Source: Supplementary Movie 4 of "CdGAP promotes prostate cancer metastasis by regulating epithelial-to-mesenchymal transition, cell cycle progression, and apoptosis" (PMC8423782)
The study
CdGAP (ARHGAP31) is a GTPase-activating protein that switches off the small GTPases Rac1 and Cdc42. The authors lower or raise its level in human prostate cancer cell lines and test migration, invasion, growth and cell death, and also study tumours in mice and patient samples.

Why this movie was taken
It is one of four wound healing movies, control and knockdown for each of two cell lines, PC-3 and 22Rv1. This one shows 22Rv1 cells carrying a short-hairpin RNA against CdGAP; the matching control is a separate movie. Cells were plated on poly-D-lysine in a 96-well plate, grown overnight, scratched with a WoundMaker tool and imaged without a fluorescent label in an IncuCyte S3 every 3 h for 27 h. The blue area and yellow lines are overlays; the paper does not define them, but they probably mark the original scratch and the currently detected wound edges. The clock is printed as days, hours and minutes. Scale bar 600 µm; field 1.46 x 1.97 mm.

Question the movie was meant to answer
How do the wound edges and the open gap change over 27 h in 22Rv1 cells with reduced CdGAP?

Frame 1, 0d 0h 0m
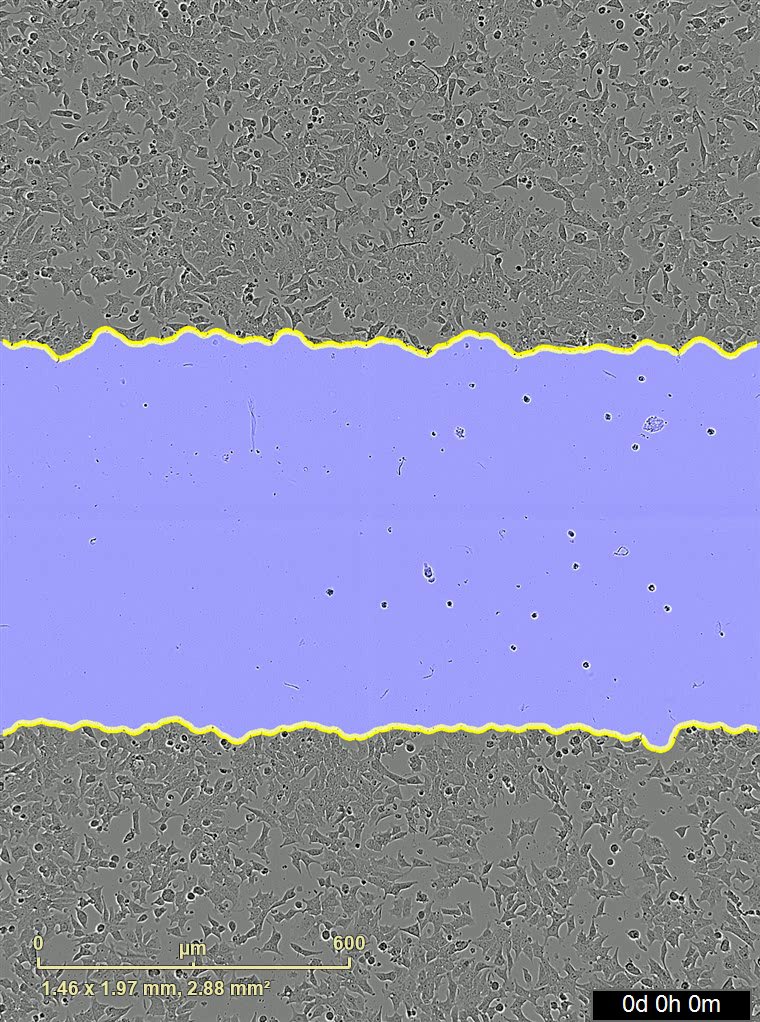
These 22Rv1 prostate cancer cells have just lost a strip of their layer, and the cells along both margins now face free substrate. In migrating cells generally, Rac1 and Cdc42 drive actin polymerisation into lamellipodia and filopodia; adhesions grip the substrate and myosin pulls the body forward, while cadherin junctions can couple neighbours into a sheet. CdGAP switches both GTPases off, so its knockdown might be expected to boost protrusion. Yet migration needs these switches to cycle locally, and in breast cancer cells CdGAP promotes motility independently of its GAP activity and represses E-cadherin [PMC5837747], so its loss could instead slow closure. Over 27 h, division and cell loss can also alter the gap, and judging the knockdown's effect requires the separate control.

At time zero the wound is about 740 µm across, and its fairly straight margins show no organised advance. Behind them, many cells are spread, angular or spindle-shaped and separated by bare patches, so this is a subconfluent population rather than a sealed epithelium, with room to move backward as well as forward. Scattered round cells there could be mitotic, loosely attached or dying. The gap holds mostly isolated round bodies and fragments, probably scratch-detached cells and remnants. One larger body is slightly elongated with a short process, so it may be a living cell left behind on the substrate.

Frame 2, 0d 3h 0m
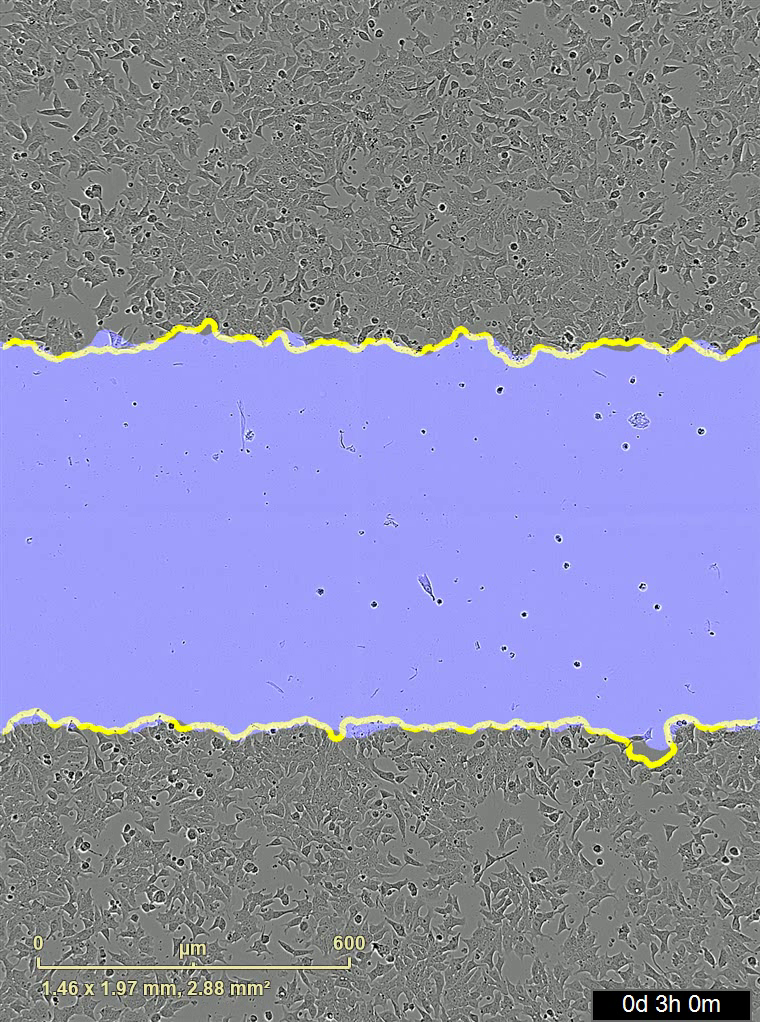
The wounded cells are still in an early response phase: individual margin cells spread into the gap, but the population has not yet begun a coordinated advance. Cells fill a few shallow bays on both sides, gaining up to about 20–40 µm locally. Other stretches stay put, and one notch in the lower margin has deepened, probably because a bare patch just behind it has joined the gap, while a cell reaches partly across its mouth. Net closure is only about 10 µm and the gap stays over 700 µm wide. Such patchy gains fit protrusion and adhesion by single cells, probably driven by Rac1 and Cdc42. Retraction or loss of loosely attached cells could also have deepened the notch.

The elongated body in the gap proves to be a living cell. It has spread from a compact shape into a polarised one and shifted roughly 35 µm toward the lower margin, with its broad end left where it started and its narrow end reaching forward to a round body. Stranded cells can therefore contribute to refilling, and this one outpaces the margins. Most round bodies nearby remain unspread. Slow early closure alone says nothing about the knockdown.

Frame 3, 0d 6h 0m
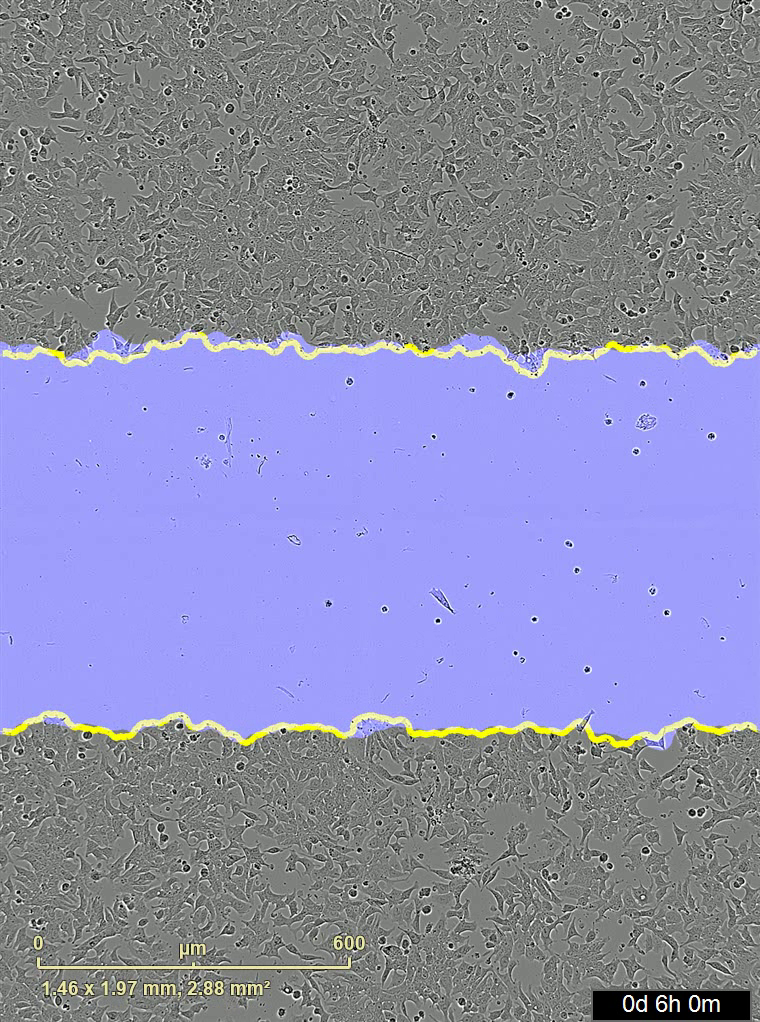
The margin cells are still advancing one by one, and they are now mainly evening out the wound edge. On the upper side they have spread across an indentation, gaining roughly 20–30 µm locally, and a neighbouring bulge reaches slightly farther out. On the lower side, cells span the mouth of the notch, but bare substrate remains behind them, so they bridge the opening rather than fill it. Nearby, a spindle-shaped cell pokes a few tens of µm into the gap, more like individual protrusion than a cohesive sheet. The gap remains over 700 µm wide, because most margin cells have barely moved once the small shift of the whole view is discounted.

The polarised stranded cell has lengthened and moved another 10–20 µm toward the lower margin. Its narrow end leads while the broad end is drawn along behind, so the narrow end is not simply a trailing tail. The round body that lay at its tip has been displaced to one side, probably because it is loosely attached. Most round bodies stay unspread; a few new ones probably drifted in. Limited Rac1/Cdc42 cycling or adhesion could explain the slow margins, but neither is visible here.

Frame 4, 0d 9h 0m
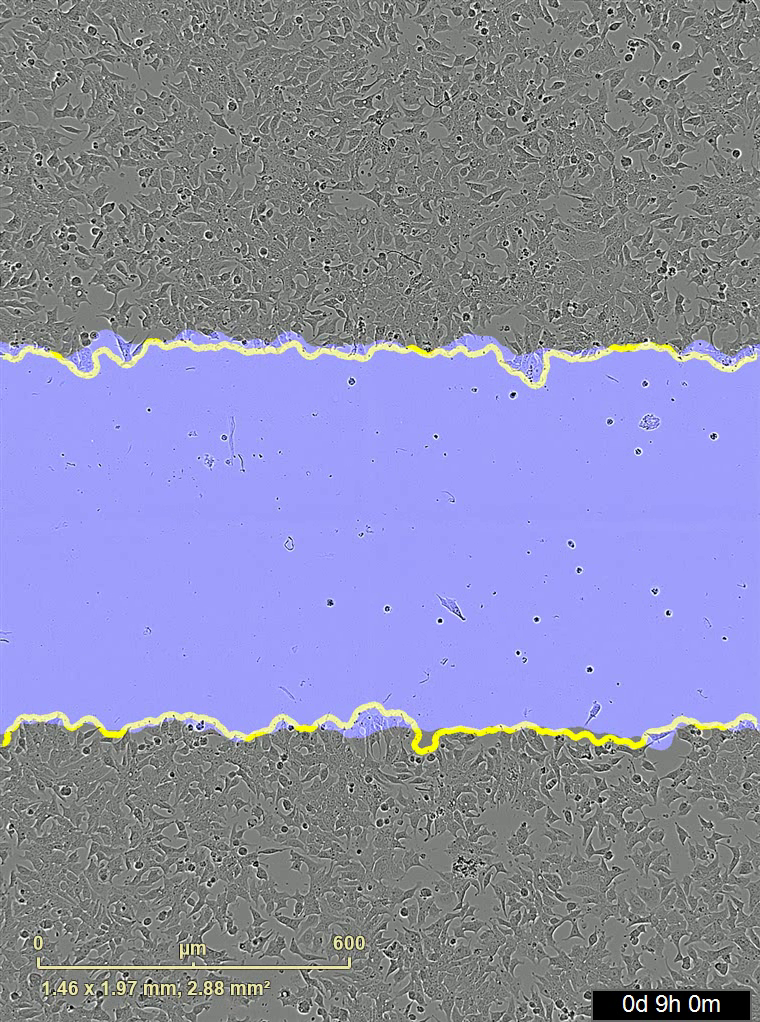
The wounded cells are now advancing from a few local outgrowths, while most of the margin barely moves. Two bulges on the upper side and one on the lower side each gain roughly 20 µm. Beside the lower bulge, a bay has opened in the margin, probably because cells spread or moved apart and an existing bare patch joined the gap. Neighbours seem weakly coupled, so forward movement in one place does not pull the adjacent margin along. Net closure stays small, with the gap near 720 µm wide. Behind the lower margin, one cell shows a bar-like plate across its middle, probably metaphase chromosomes, so division is likely adding cells to the layer.

The spindle cell that had been poking out from the lower margin now lies mostly ahead of it, with a broad front and a narrow rear whose tip still ends close to the margin. That fits single-cell migration, which needs protrusion and rear release, but release is not yet clear. The stranded cell has broadened in its middle and moved almost 20 µm farther toward the lower margin, narrow end first. At about 6 µm per hour it outpaces the average margin, which gains less than 2 µm per hour, so attachment to or crowding by neighbours may be part of what holds the margin cells back.

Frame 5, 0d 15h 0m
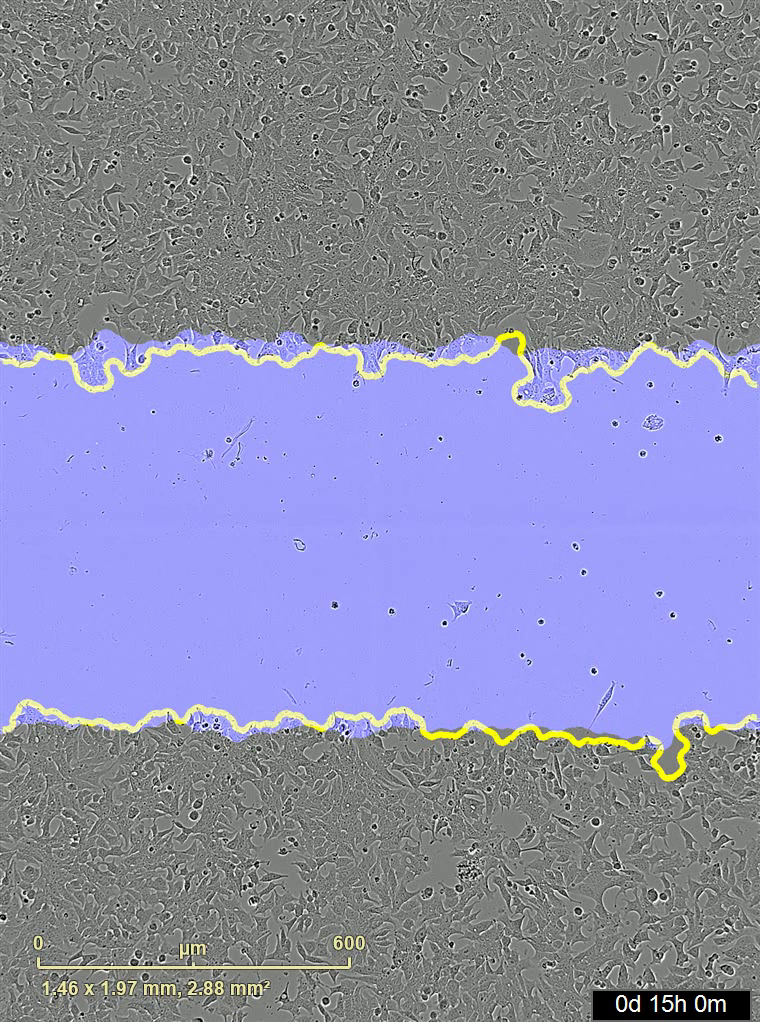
The margin cells still advance as separate local outgrowths, and over these six hours their forward gains are partly cancelled by new openings. On the upper side the largest bulge extends about 40 µm and a smaller one nearby about 30 µm, yet the margin right beside the large bulge falls back behind the original scratch. On the lower side, the stretch away from the notch creeps forward by about 10–20 µm, but the cell spanning the notch has pulled aside and the bare patch behind it joins the gap, so the bridge was only temporary. The gap is still about 700 µm wide. Weak cell–cell coupling would explain these openings, but cell loss could contribute.

The spindle cell's front has advanced roughly 50 µm while its thin tail stays at the margin, stretching the cell to about 110 µm. Slow rear detachment may limit its travel. The stranded cell has become triangular and barely moved, probably because competing protrusions replaced its single axis.

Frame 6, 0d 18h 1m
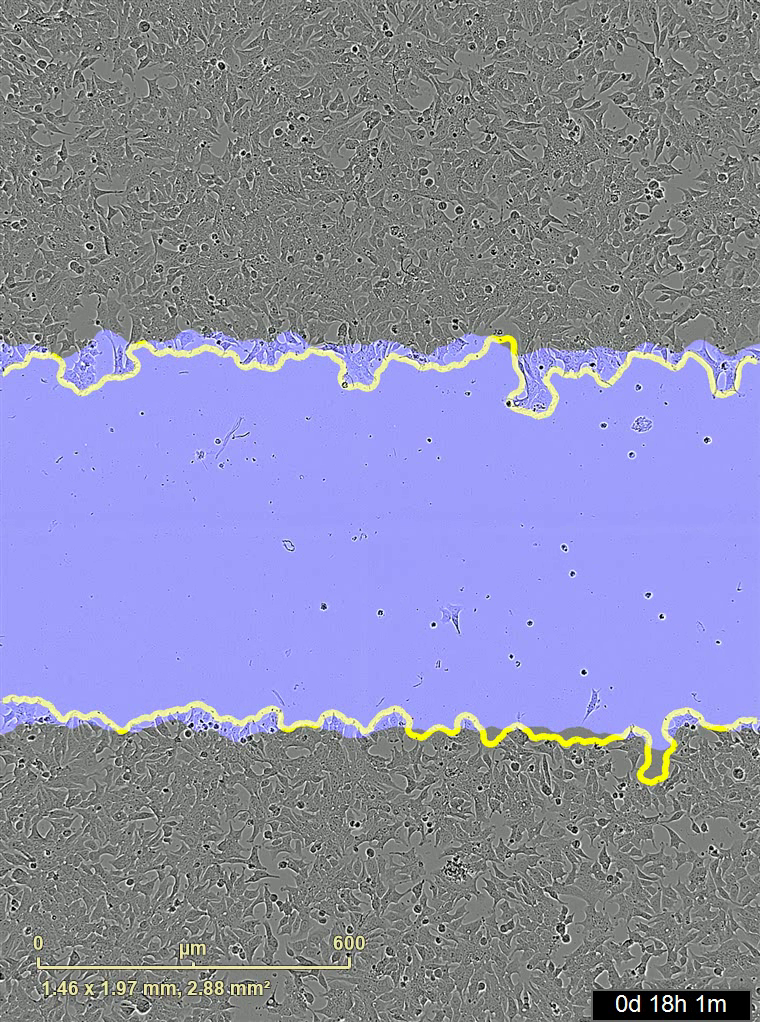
The margin cells keep extending separate outgrowths, and closure is still slow. On the upper side, the middle bulge reaches about 20 µm farther and the longest only about 10 µm. Another bulge widens mainly along the margin, filling the neighbouring bay. Farther along, cells broaden a thin protrusion around a clear space, so the traced edge jumps forward there although the tip itself hardly moves. On the lower side, a small bulge gains about 15 µm, but the deep notch stays open, suggesting that its flanking cells do not readily pull together or spread across it. The gap remains roughly 690 µm wide.

The spindle cell has shortened from about 110 to about 70 µm, allowing for the shift of the view: its tail has drawn up, now free of the margin, but its front has also pulled back. Rear detachment is therefore unlikely to be its only limit. Contraction without a stable leading protrusion probably gives little net travel. The stranded cell covers roughly half as much area again, with a flat, spread part and a narrow process, though two overlapping cells are possible. It has moved only about 10 µm, still toward the lower margin.

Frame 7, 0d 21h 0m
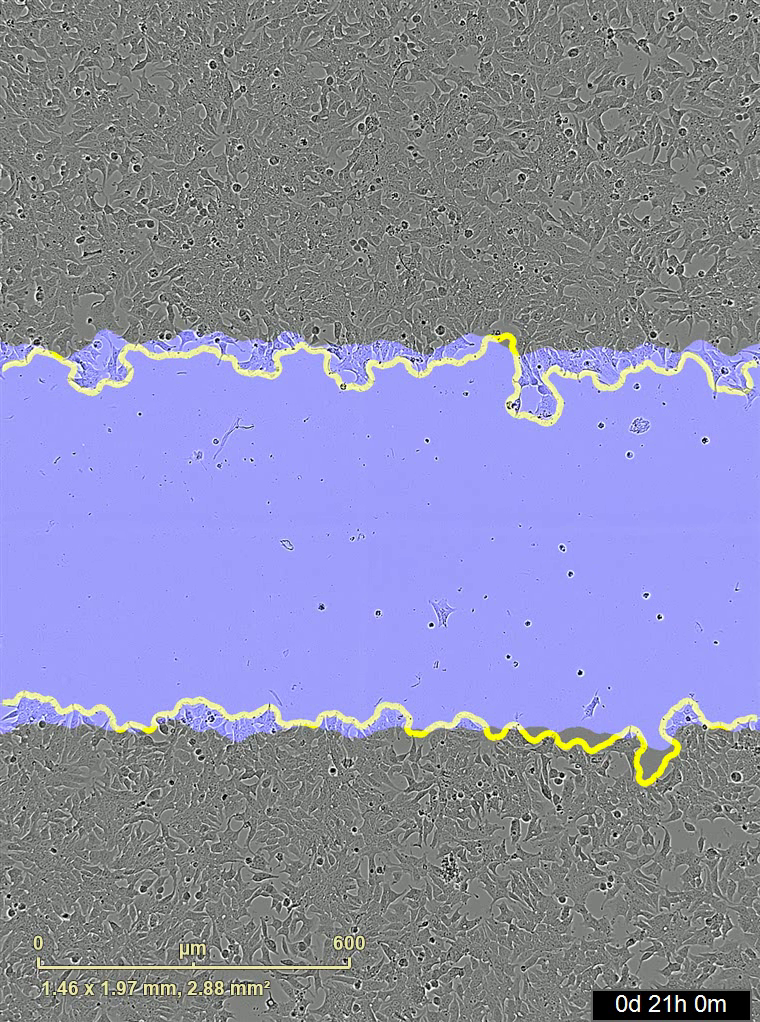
The margin cells are still gaining ground slowly, and the longest outgrowth on the upper side now thins as it extends: its tip advances about 15 µm while its cells spread around a clear space, probably bare substrate. The front cells may be pulling away faster than followers fill in behind, so the traced edge overstates coverage there. Elsewhere on this margin, a small outgrowth gains about 15–20 µm, while another broadens sideways.

On the lower side, the bulge flanking the notch advances almost 20 µm, yet the notch widens and the neighbouring bay deepens by 10–15 µm. Closure is again partly cancelled, leaving roughly 680–690 µm.

The spindle cell shortens slightly to about 55 µm and stays in place. The stranded cell has become a single many-pointed shape, making two cells less likely, and has moved back about 15 µm toward the round body, its first clear reversal after a nearly straight course toward the lower margin. Loss of its single axis preceded this turn, so competing protrusions may have changed its direction.

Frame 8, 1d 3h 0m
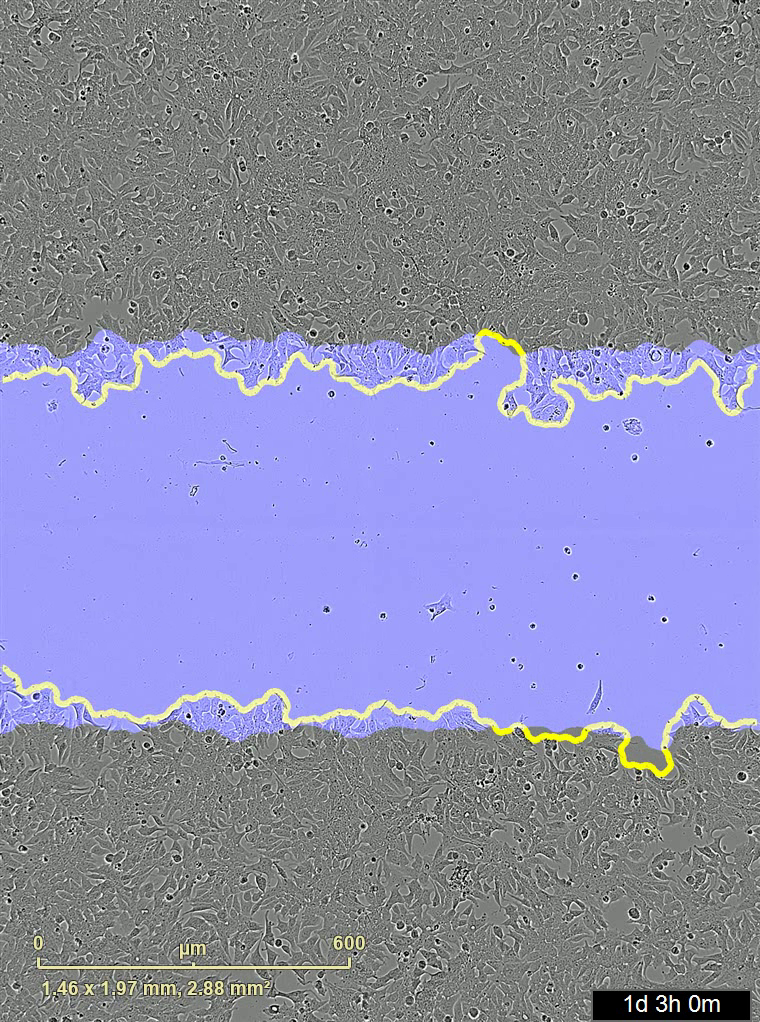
The margin cells make their clearest collective gain in these last six hours, as previously static stretches catch up with the outgrowths: the gap narrows at about 5 µm per hour, against about 3 before. On the upper side, cells fill the bay beside the middle bulge by up to about 35 µm. The longest outgrowth stops extending and spreads, shrinking its internal clear space, so followers are catching up with its front, but the opening beside it deepens by roughly 15 µm. On the lower side, one dormant stretch advances nearly 50 µm and a shallow bay partly refills. The notch, which I thought resisted refilling, becomes about 20 µm shallower but broader.

The spindle cell thins and moves about 20–25 µm farther into the gap, clear of the margin. The stranded cell moves a similar distance away from the lower margin, continuing its reversal, with the round body now apparently attached to it.

The gap ends near 650 µm, roughly 13% narrower. Spreading and migration, possibly helped by division, produce partial closure; the control must show whether CdGAP loss slows it.

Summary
Scratching gave the margin cells free substrate to enter, which they probably do by Rac1/Cdc42-driven protrusion, adhesion and contraction. No label shows these proteins here.

At 0 h, 22Rv1 cells faced a gap of about 740 µm, with bare patches in the layer behind them. By 6 h, individual cells had filled shallow bays, but the margins had barely advanced. By 15 h, separate outgrowths reached tens of µm into the gap while openings formed beside them, so little net ground was gained and the gap was still about 700 µm wide. At 18 h the outgrowths had lengthened or broadened only slightly. By 27 h, previously static stretches had joined the advance and the gap was near 650 µm.

One cell stranded in the gap travelled almost straight toward the lower margin, covering about 70 µm in 9 h, several times faster than the average margin. It then slowed, became many-pointed and reversed. These cells can therefore move, and something at the margin may hold them back. Meanwhile, cells covered many of the bare patches behind the margins. Spreading, migration and division could all contribute; a metaphase-like cell at 9 h supports some division.

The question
Both margins advance unevenly, and the gap narrows by about 95 µm, or 13%, without closing. It narrows at about 3 µm per hour until 21 h and about 5 µm per hour afterwards. Once a slow shift of the view of about 20 µm is removed, the margins contribute almost equally, roughly 45 µm each; the fixed scratch overlay makes the upper one look faster. Cells on the upper side move forward along most of its length except at one opening. On the lower side, most of the margin advances while the notch and a stretch beside it stay near or behind the original scratch.

The movie clearly answers how this wound changes, with some uncertainty from edge tracing. The matched control movie, traced the same way, narrows from about 715 to about 535 µm, or 25%, roughly twice as much. This fits slower closure after CdGAP loss, but it is one well of each. The control layer is also visibly denser at 0 h, with far fewer bare patches, so starting density could explain part of the difference.

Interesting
First, cells fill bare patches behind the margins while the wound closes slowly (0 h versus 27 h). Backfilling could absorb cells and delay the advance, and the denser control has less to fill. The filling is clear, the link to the delay a guess. Scratching layers of matched starting density, with nuclei tracked and division blocked, would test it.

Second, an opening beside the longest upper outgrowth and the lower notch persist from 15 to 27 h, whereas a smaller opening beside an outgrowth in the control has filled by 21 h. Weak cell–cell coupling might let neighbours separate. Yet CdGAP represses E-cadherin in breast cancer cells [PMC5837747] and its expression disrupts epithelial junctions [PMC5569031], so its loss would be expected to strengthen coupling; low density, local cell loss or damaged coating may be likelier. I am confident of the persistence, not the cause. E-cadherin imaging, a death marker and staining of the coating would help separate these.

Third, the stranded cell moves with its narrow end leading, persists for 18 h, then reverses once it has several points, suggesting competing protrusions. This is one cell. In osteosarcoma cells, CdGAP depletion steepens the Rac1 gradient at the leading edge and lowers directionality at a rigidity boundary [PMC3954768]. Sparse control, knockdown and CdGAP-rescued cells imaged every few minutes with Rac1/Cdc42 activity sensors would show whether CdGAP stabilises a single front here.

